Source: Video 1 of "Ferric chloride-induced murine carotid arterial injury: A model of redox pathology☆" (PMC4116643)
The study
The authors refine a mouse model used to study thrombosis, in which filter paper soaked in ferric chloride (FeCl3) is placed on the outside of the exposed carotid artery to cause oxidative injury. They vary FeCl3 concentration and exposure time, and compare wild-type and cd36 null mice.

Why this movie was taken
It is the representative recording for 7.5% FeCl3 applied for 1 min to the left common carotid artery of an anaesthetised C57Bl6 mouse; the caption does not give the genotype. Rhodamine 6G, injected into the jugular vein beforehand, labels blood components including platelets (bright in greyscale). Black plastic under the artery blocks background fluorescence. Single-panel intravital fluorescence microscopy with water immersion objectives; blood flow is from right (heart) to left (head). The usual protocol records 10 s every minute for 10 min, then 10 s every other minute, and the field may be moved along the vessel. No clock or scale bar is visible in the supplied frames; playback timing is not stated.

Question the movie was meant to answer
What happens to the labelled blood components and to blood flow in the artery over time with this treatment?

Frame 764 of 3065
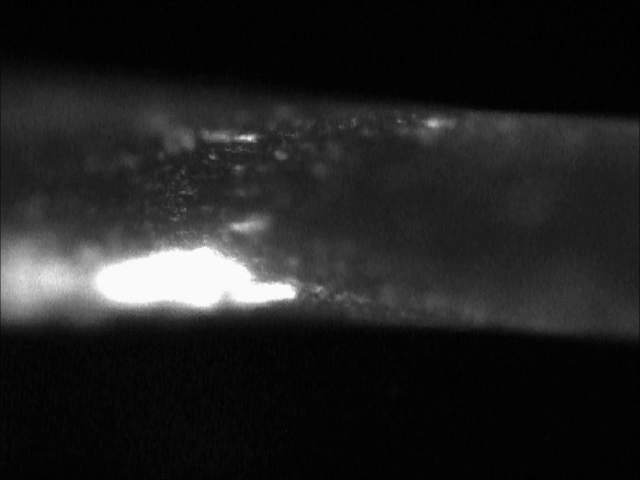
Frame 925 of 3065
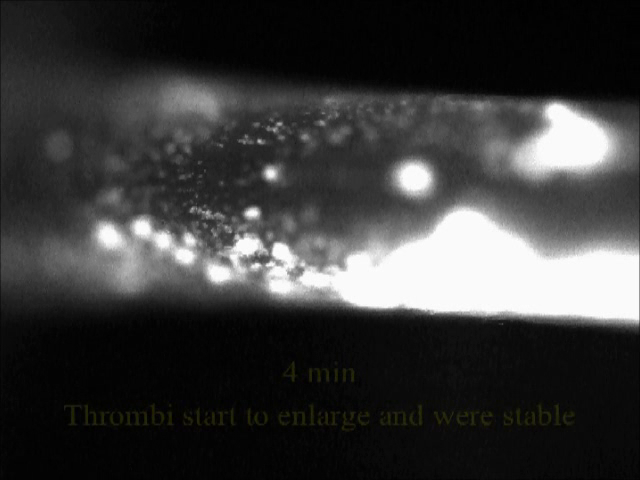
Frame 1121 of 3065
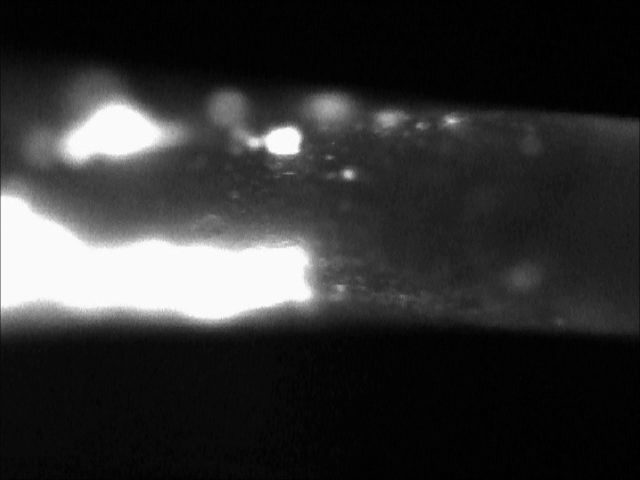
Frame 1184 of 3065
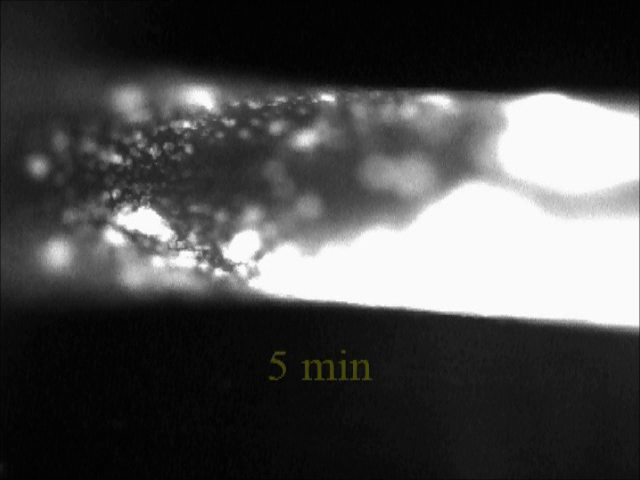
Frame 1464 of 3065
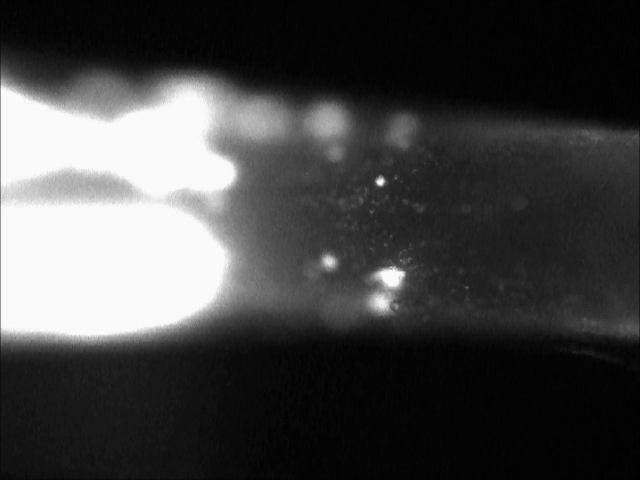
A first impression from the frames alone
Discrete, rounded seeds of similar size appear first, then fuse into the second wall thrombus. Seen: at 3 min isolated compact spheres appear, and at 4 min a bead-like row lines the main wall headward (frame 925) while several aggregates stand along the opposite wall (frames 962-1137). At 5 min the opposite-wall thrombus is a chain of lobes. By rough measurement from the main peak, several 4 min aggregates fall close to 5 min lobes or remaining beads, with a similar small offset. The plug margin on that wall is scalloped at 6 min. This suggests nucleation at fixed points rather than even coating. Known: other FeCl3 studies report iron-rich spherical bodies on the luminal surface and adherent red-cell material. Inference: such sites could be the seeds. Defocus also rounds small aggregates, so size uniformity is uncertain.

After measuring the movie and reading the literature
Separate small clots grow in place and merge
In one iron-injured mouse artery, about half or more of the separate small clots are found at the same places on the wall a minute later, and some appear to merge into the later blocking clot, much as the paper's own graphical abstract shows; why those places were chosen cannot be seen.

Does a clot in an iron-injured artery spread evenly or grow from separate points? The first reader proposed round seeds of similar size at 3-4 min that fuse into the second wall thrombus at 5 min. The part about places holds; the part about size does not, and the merging itself was never filmed.

The movie is a series of short scans with cuts between minutes. I tracked the stage and rebuilt one mosaic per minute. Using shifts fixed beforehand by image registration, 3-4 of 5 opposite-wall bodies at 3 min are refound at 4 min, 6-7 of 12 from 4 to 5 min and 9 of 13 from 5 to 6 min, all more than position-randomised patterns give. The 3 to 4 min step is weakest: several registrations disagreed, and with the independent shift no body matches within 8 px.

The link from seed to lobe is only borderline. Four of seven lobes at 5 min lie near a 4 min aggregate (P about 0.06; 2 of 7, P=0.30, with a tighter limit), although the median distance is shorter than chance; two lobes lie between seeds. About half of the 4 min bodies are not refound separately, partly because the fused mass covers them.

The round, uniform appearance is mostly optical. One body can triple in apparent width with focus, and at best focus sizes still differ up to 3.9-fold. Several are irregular, tailed clumps. No iron, red-cell or endothelial label is present, so the cause of the sites, iron-rich bodies included, is untested. Spacing shows nothing special.

The source paper already shows the process. Its graphical abstract pairs two stills 30 s apart in which separate bodies stay in place, several enlarge, and upper-wall bodies become one mass (by eye). Its text describes scattered tiny thrombi that enlarge and stable later thrombi from 3-4 min, and Figs 2 and 4 show discrete bodies before larger masses. Figs 1 and 3 do not bear on it. A second FeCl3 carotid paper reports microaggregates first, and local nucleation is described for jugular puncture.

What remains as new is small: a count of sites refound over three minutes in one vessel. The best reading is growth in place with some joining of neighbours, an ordinary course for this model. With no second movie, repetition is untested except in stills.

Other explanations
1. Iron-rich or red-cell-derived bodies as the starting points: about 0.15, untestable here; no iron, red-cell or endothelial label. The paper cites FeCl3-filled, tissue-factor-rich endothelial buds. Visible bodies at an assumed 2 um per px (artery width assumed about 0.45 mm) are about 20-70 um, so they are aggregates, not the bodies themselves.
2. Even coating that looks beaded: 0.1. For: 2 of 7 lobes lie between seeds; saturation hides structure. Against: dark gaps between in-focus aggregates and recurring positions.
3. Defocus: 0.9 as the reason for the round, uniform look; 0.05 for the positions, which recur.
4. Fresh emboli lodging each minute: 0.05 for the matched bodies; open for unmatched ones and for new 5 min beads (918,278; 975,197).
5. Leukocytes: 0.05; bodies are too large (inference) and the movie labels leukocytes only at 11 min.
6. Special spacing: no support; spacing CV 0.50 for 11 aggregates, biased by merging of close pairs.

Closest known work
Nearest: PMC4116643 (opened, the source). Same: discrete thrombi, stable and enlarging, shown enlarging and joining in its graphical abstract. Left as new: only the count of aggregates refound at the same sites over 3-6 min in one vessel.
PMC5576334 (passages opened): FeCl3 carotid, microaggregates at 3-8 min, then first thrombus of 40 um or more (mean 5.8 min in wild type). Same order of events; passages read do not map seeds to lobes.
PMC8445961 (passages opened): jugular puncture thrombi built from locally nucleated aggregates 20-30 um apart. Same concept; vein, puncture, electron microscopy.
Spherical-body and red-cell FeCl3 papers were searched for but not returned, so they are recalled leads only.

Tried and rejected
3 to 4 min registration: lower-wall blobs alone gave (-2 to 0,+8), 6 of 14; whole lower half NCC gave -176; the right-hand region gave (116,12); upper texture in x440-680 had an equal rival at -198 (0.44 each). Only lower-left texture (40,10) and whole upper texture (50,8) agree, so this step is weaker. At (40,10), 0 of 5 match within 8 px. Heartward lower-wall blob voting at 4-5 min gave a spurious -86 from 7 features. The heartward corner landmark had a close rival (0.94 against 0.92). 2 to 3 min alignment was ambiguous, so whether 3 min bodies are survivors of the washed-away clots is undecided. The 18 px lobe limit and offsets are post hoc. PMC3679493, a guessed id, was unrelated.

